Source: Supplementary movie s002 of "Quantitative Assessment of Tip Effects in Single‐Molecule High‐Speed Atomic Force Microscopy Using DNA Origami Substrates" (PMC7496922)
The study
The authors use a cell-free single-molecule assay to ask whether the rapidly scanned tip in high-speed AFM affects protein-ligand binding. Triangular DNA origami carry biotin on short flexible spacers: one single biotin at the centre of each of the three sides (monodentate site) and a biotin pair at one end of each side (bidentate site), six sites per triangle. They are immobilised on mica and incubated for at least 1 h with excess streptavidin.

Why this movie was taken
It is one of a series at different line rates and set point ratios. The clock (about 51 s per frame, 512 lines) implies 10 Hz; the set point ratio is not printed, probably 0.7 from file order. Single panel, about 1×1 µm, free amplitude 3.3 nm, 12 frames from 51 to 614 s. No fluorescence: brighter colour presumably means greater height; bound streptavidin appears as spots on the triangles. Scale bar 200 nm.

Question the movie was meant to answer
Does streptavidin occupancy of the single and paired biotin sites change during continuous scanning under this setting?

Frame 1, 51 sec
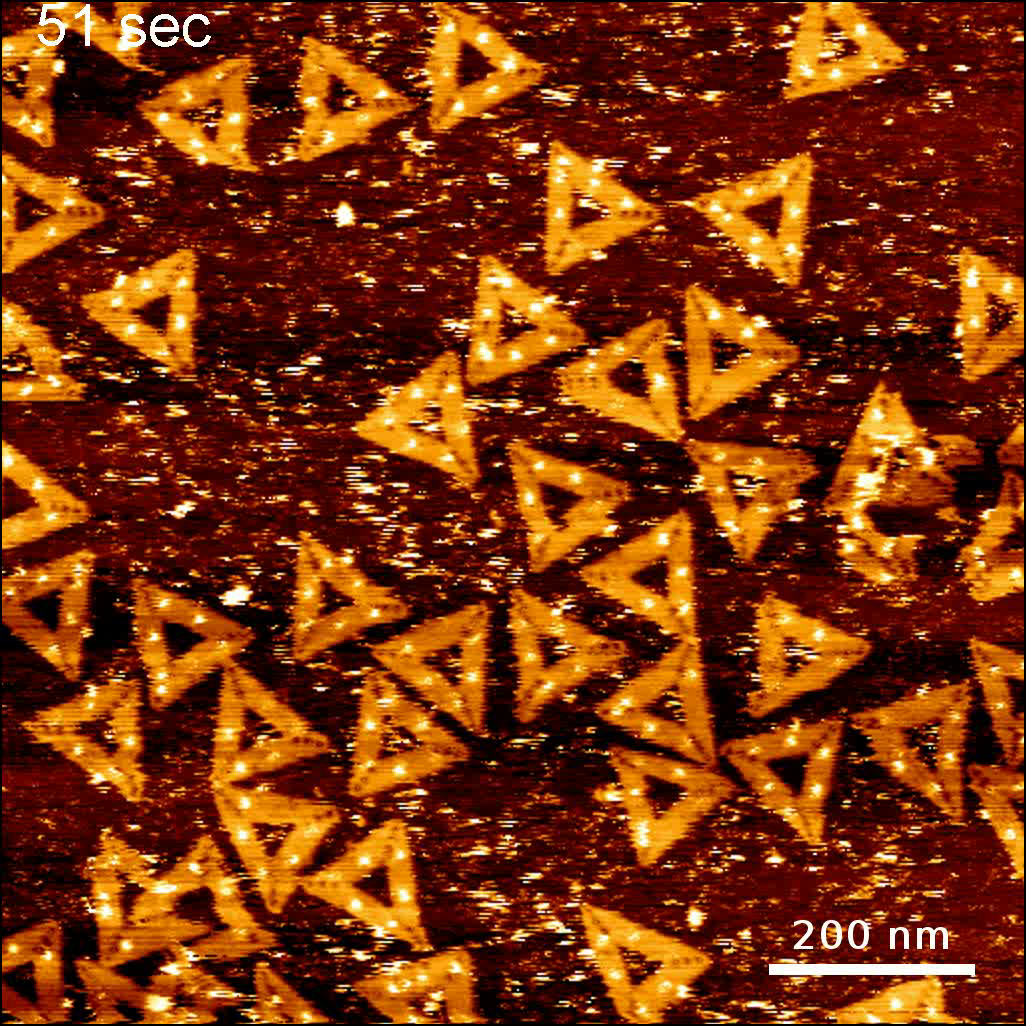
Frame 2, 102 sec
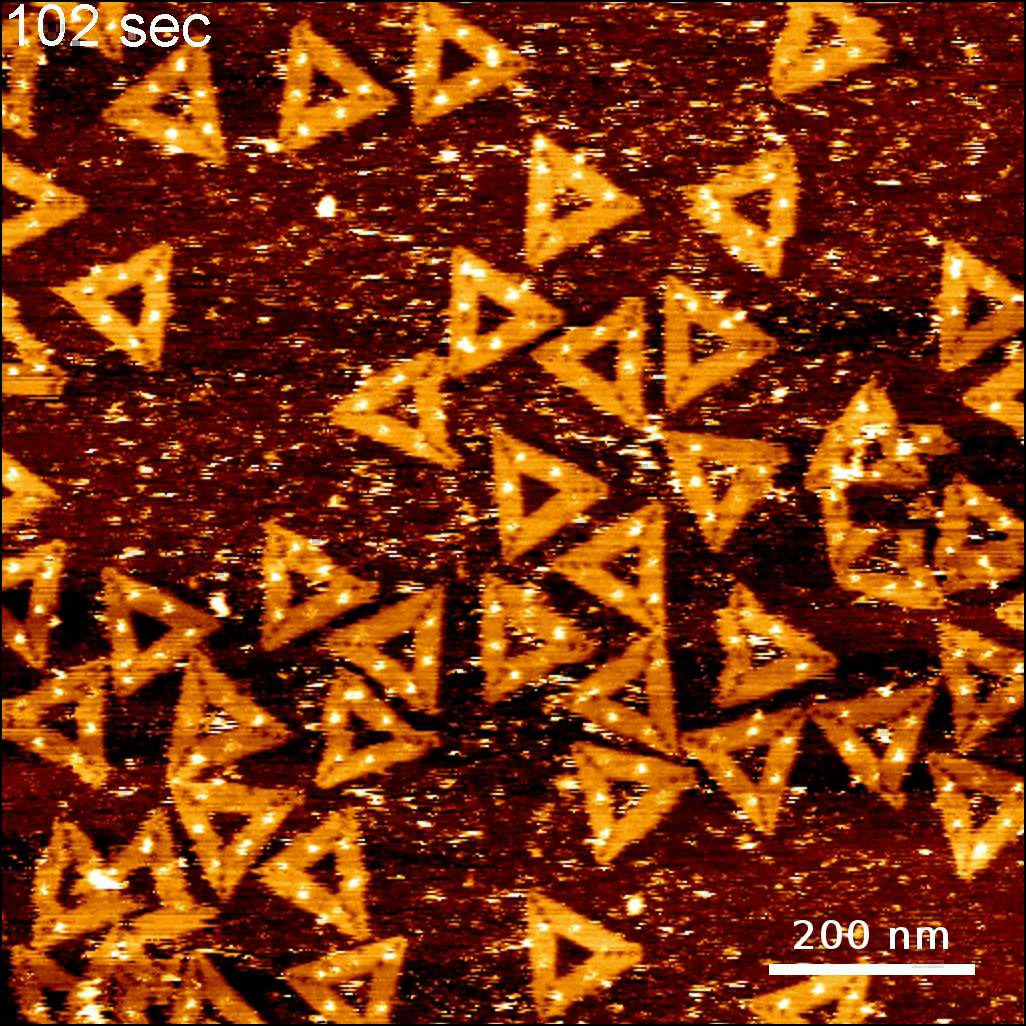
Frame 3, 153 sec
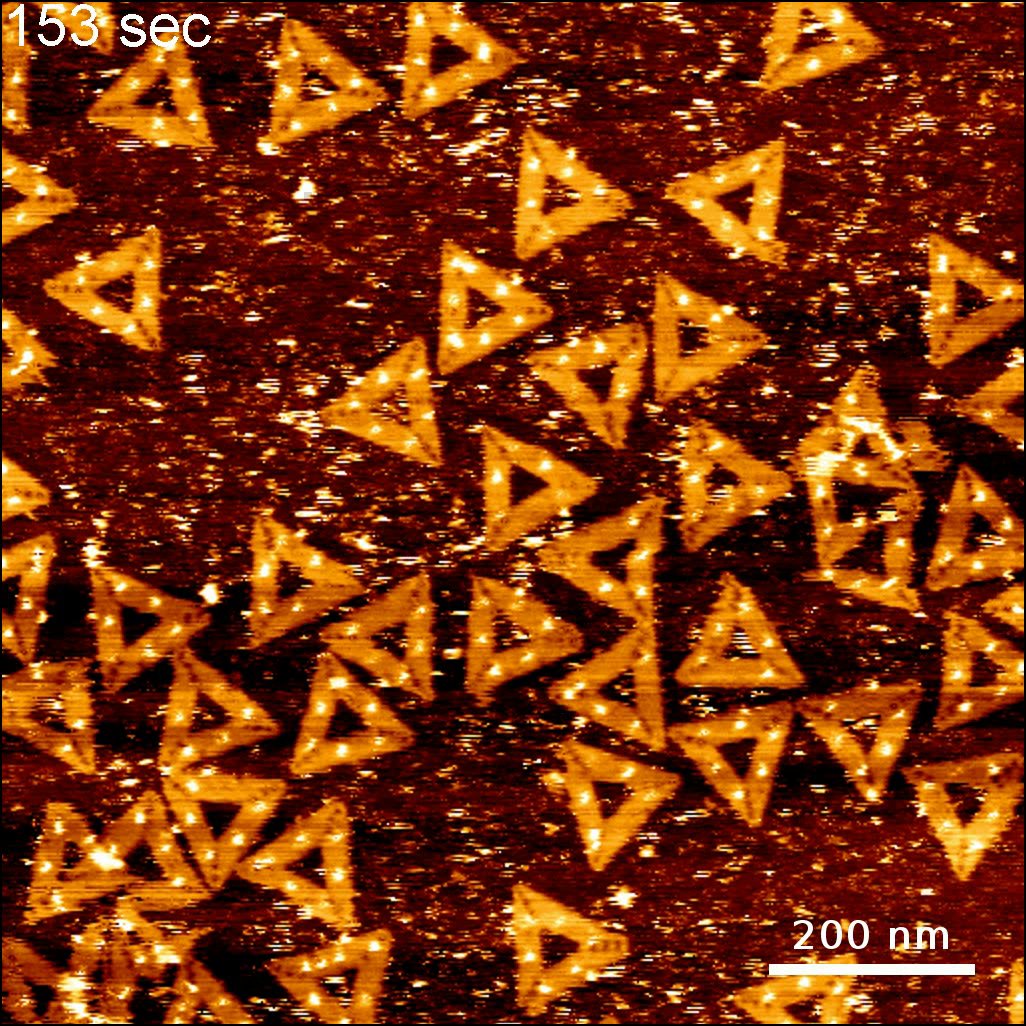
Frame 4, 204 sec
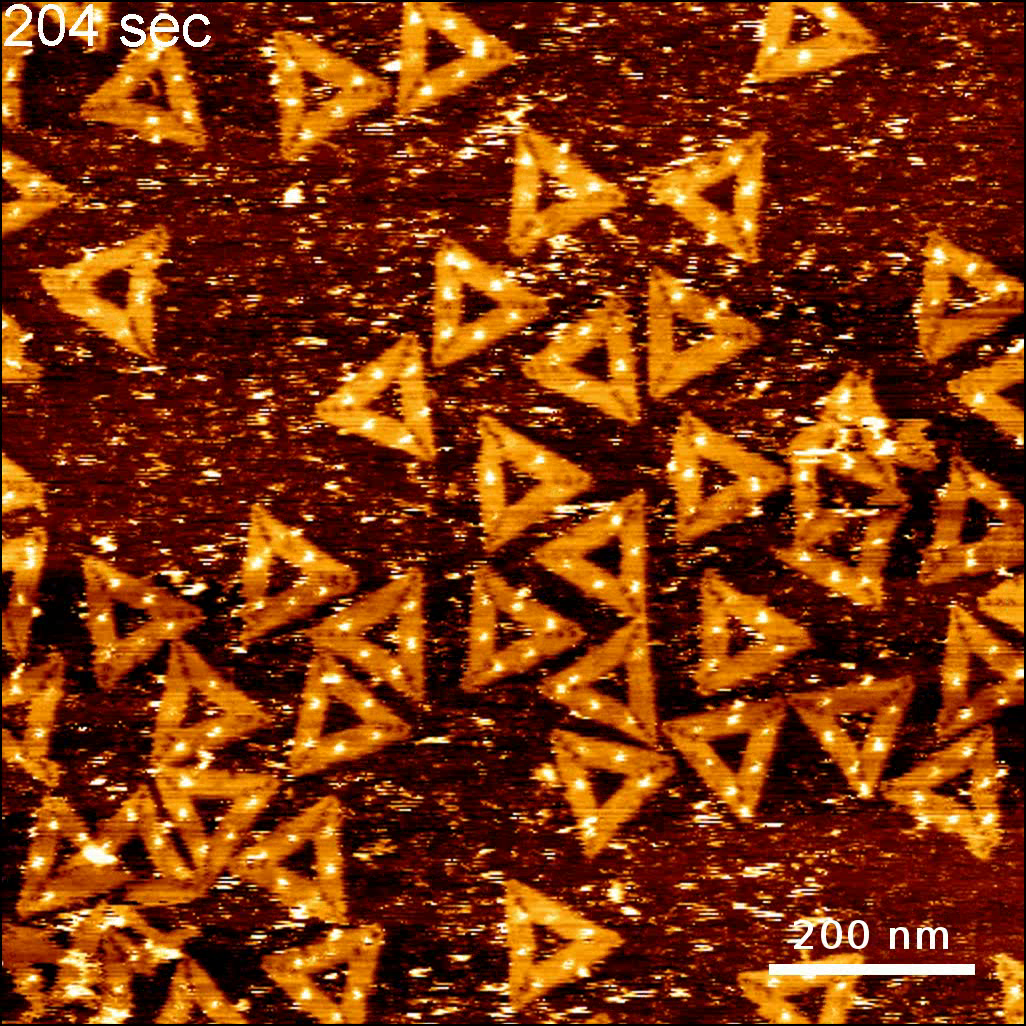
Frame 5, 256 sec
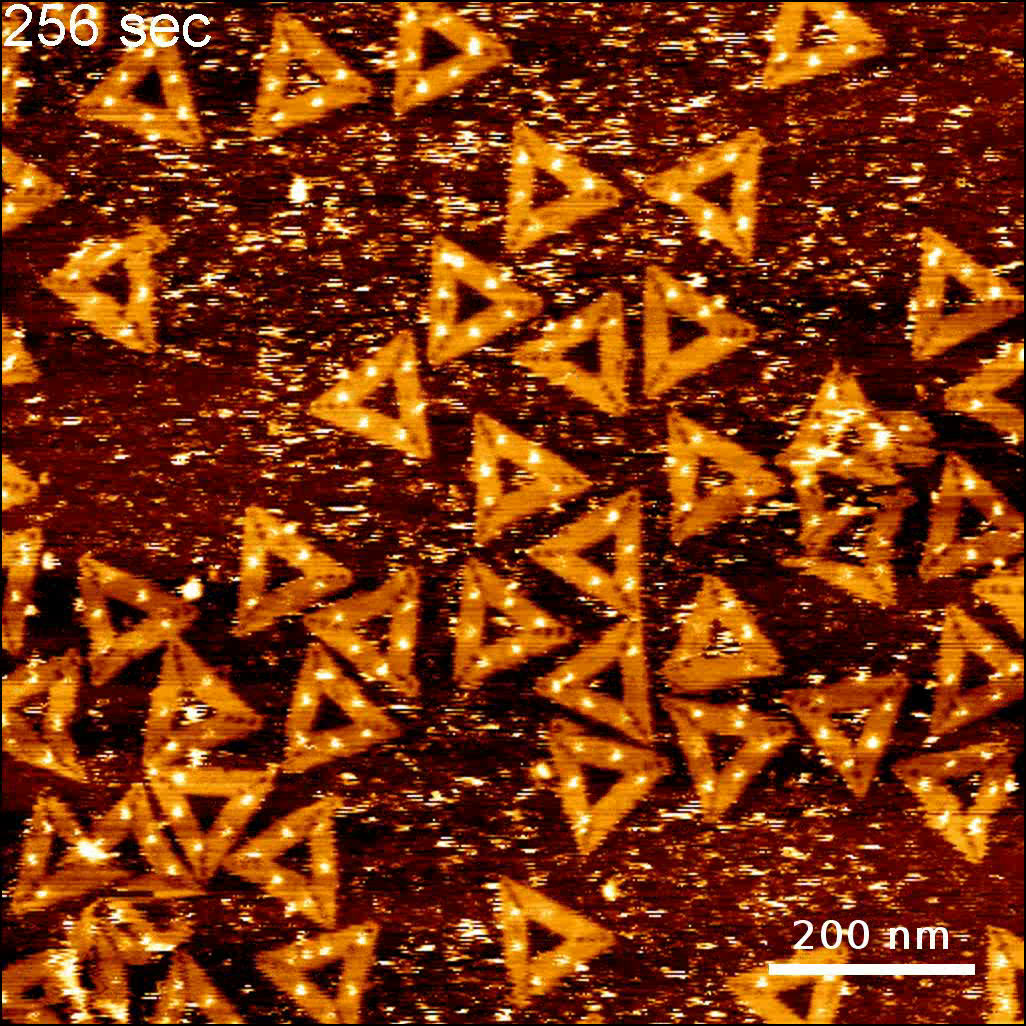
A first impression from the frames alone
Early deficit at paired sites that disappears within two passes while single sites stay flat. Seen (earlier counts): filled pairs rise from about 79% at 51 s to about 84% and then 91% by 153 s, while singles stay near 80%. Inference: if each biotin is independently available about 79% of the time, at least one of a pair should be available about 95% of the time. The later pair value approaches this, so the low first value is the anomaly, and it follows at least 1 h in excess streptavidin. Pairs may start with two separately tethered, mobile proteins that blur, and become one bridged, compact tetramer once one is displaced. Alternatives are delayed binding, tip settling, or pairs near corners being harder to resolve at first. Scanning could therefore convert a binding mode, beyond simply removing or adding protein.

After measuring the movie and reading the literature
Paired sites start dim, not empty
In this movie 59 of 63 paired biotin sites already carry a detectable spot in the first scan, 18 of them faint, so the apparent early deficit comes from faintness rather than missing protein, and four other movies do not show it.

The finding says that paired biotin sites begin under-filled, recover within two scans while single sites stay flat, and that scanning may convert two loosely tethered streptavidins into one bridged tetramer. I rescored 21 traceable triangles by machine. After alignment the pair and single positions appeared as two clean peaks per side, and the mirror positions gave an internal blank.

The apparent rise depends on where the line is drawn. With a strict brightness cut, pairs climb from 76% in frame 1 to 79% in frame 3 and about 90% later, with singles at 67-76%. With a cut just above the blanks, 59 of 63 pairs (94%) are detected in frame 1 and 59 in frame 3, while singles go from 49 to 50. Only one pair fills and one empties between those frames. If each biotin is available 78% of the time, a pair should be filled 95% of the time: the first frame already meets that, so the motivating anomaly is gone.

Something remains. In frame 1, 18 of 59 detected pairs are faint, against 4 of 49 singles (permutation p=0.0016). Eleven of the 18 are bright in frame 2 and 15 in frame 8; one later empties. They lie well above blank sites, so they are probably protein, though intermittent occupancy cannot be ruled out. The faint fraction dwindles over ten minutes rather than two passes, while spot height and size also grow, which suggests changing tip, force or display contrast. That alone does not explain the pair bias, and its cause is untested. Eight of the 18 sit on one range of arm orientation.

Other movies do not reproduce it: 0 of 4 scoreable. In s020, with the same frame time, 62 of 66 pairs are detected in frame 1 and only 3 are dim (singles 4 of 54). First frames of s003, s004 and s014 show 1 of 40, 8 of 61 and 8 of 66 dim pairs, not significantly more than singles, although their blanks are noisier. s008 could not be scored, and no movie repeats these exact settings.

The paper could not show a first-frame deficit, because its five triangles per movie were chosen for full initial occupancy. The nearest other study found 94% equilibrium occupancy for bidentate linkers, matching the value here; a later one weighs bridging against two-protein binding by geometry.

Conclusion: mostly a visual-threshold effect on faint spots in one movie. There is no evidence for missing protein, and the conversion of binding mode was neither demonstrated nor testable with these files.

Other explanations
1. Scan-driven change of binding mode (two loose proteins to one bridged tetramer), about 5%. For: the pair-biased excess of speckled spots in frame 1, 18 of 59. Against: dim pairs in the first frames of s003, s004, s014, s020 are 1/40, 8/61, 8/66, 3/62, never significantly more than singles; no doublets resolved; dim spots are lower, and their half-height area (19.9) differs from bright pairs (16.0) but not clearly from the four dim singles (22.0); decline over 10 min, not two passes. Mode itself not measurable here.
2. Delayed binding, true early vacancy, or intermittent occupancy within the first scan, about 5%. For: a faint spot could be a site filled for only some scan lines. Against: 0 new pair sites frame 1 to 2, 1 from 1 to 3; disc mean of dim sites far above null.
3. Orientation or corner position under the fast scan, contributing perhaps 15-25% (may overlap with the leading account). For: 8 of 12 occupied pairs on arms at 120-150 degrees are dim; by image height 1/9, 9/30, 8/20 dim from top to bottom. Against: 10 of 18 dim pairs lie on other arms; no excess in s020.
4. Chance plus selection of the frame after viewing. p=0.0016 in frame 1, but frames 2-12 give p=0.17-1.0 and the other four first frames 0.17, 1.0, 0.32, 0.70.

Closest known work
PMC7496922 (source, opened): same data; only triangles fully occupied at the start; reports tip-induced loss and later recovery, no initial pair deficit.
PMC11475364 (opened, passages) is the nearest: mono- and bidentate dT7 linkers under HS-AFM; equilibrium occupancy about 80% (conventional), 90% (flexible single), 94% (bidentate). Same: bidentate level equals the 94% here; permanently empty sites ascribed to missing or unlabelled staples. Differs: no early rise or brightening reported in the passages read.
PMC12257290 (opened, passages): bridging of two biotins by one protein against two proteins on neighbouring biotins, by distance and spacer; about 80% at bidentate markers. Same: both modes considered. Differs: no conversion during scanning in the passages read.
Left as new: only the unexplained, unrepeated excess of faint pair spots in frame 1 of one movie. Two searches found no report of a scan-driven change of mode.

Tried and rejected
A single global brightness cut: rejected because heights rescale between frames. Mirror-landed triangles (5 of 21) were reassigned by chirality, not dropped. Broadening test on dim pairs: area not clearly distinct from the only four equally dim singles. Orientation as sole cause: enrichment at 120-150 degrees, not sufficient. s008: too few triangles fitted. Results against my reading: the pair bias survives a within-triangle permutation; s003 shows the opposite trend (dim pairs increase, rho 0.74); null positives in frame 1 are high in s003 (9 and 8 of 42), s004 (11 and 5 of 63) and s014 (12 and 11 of 75), so those controls are weaker than s020 (4 and 6 of 66), and later frames of s004 reach 26 of 63. Heights come from compressed colour video, not raw data.

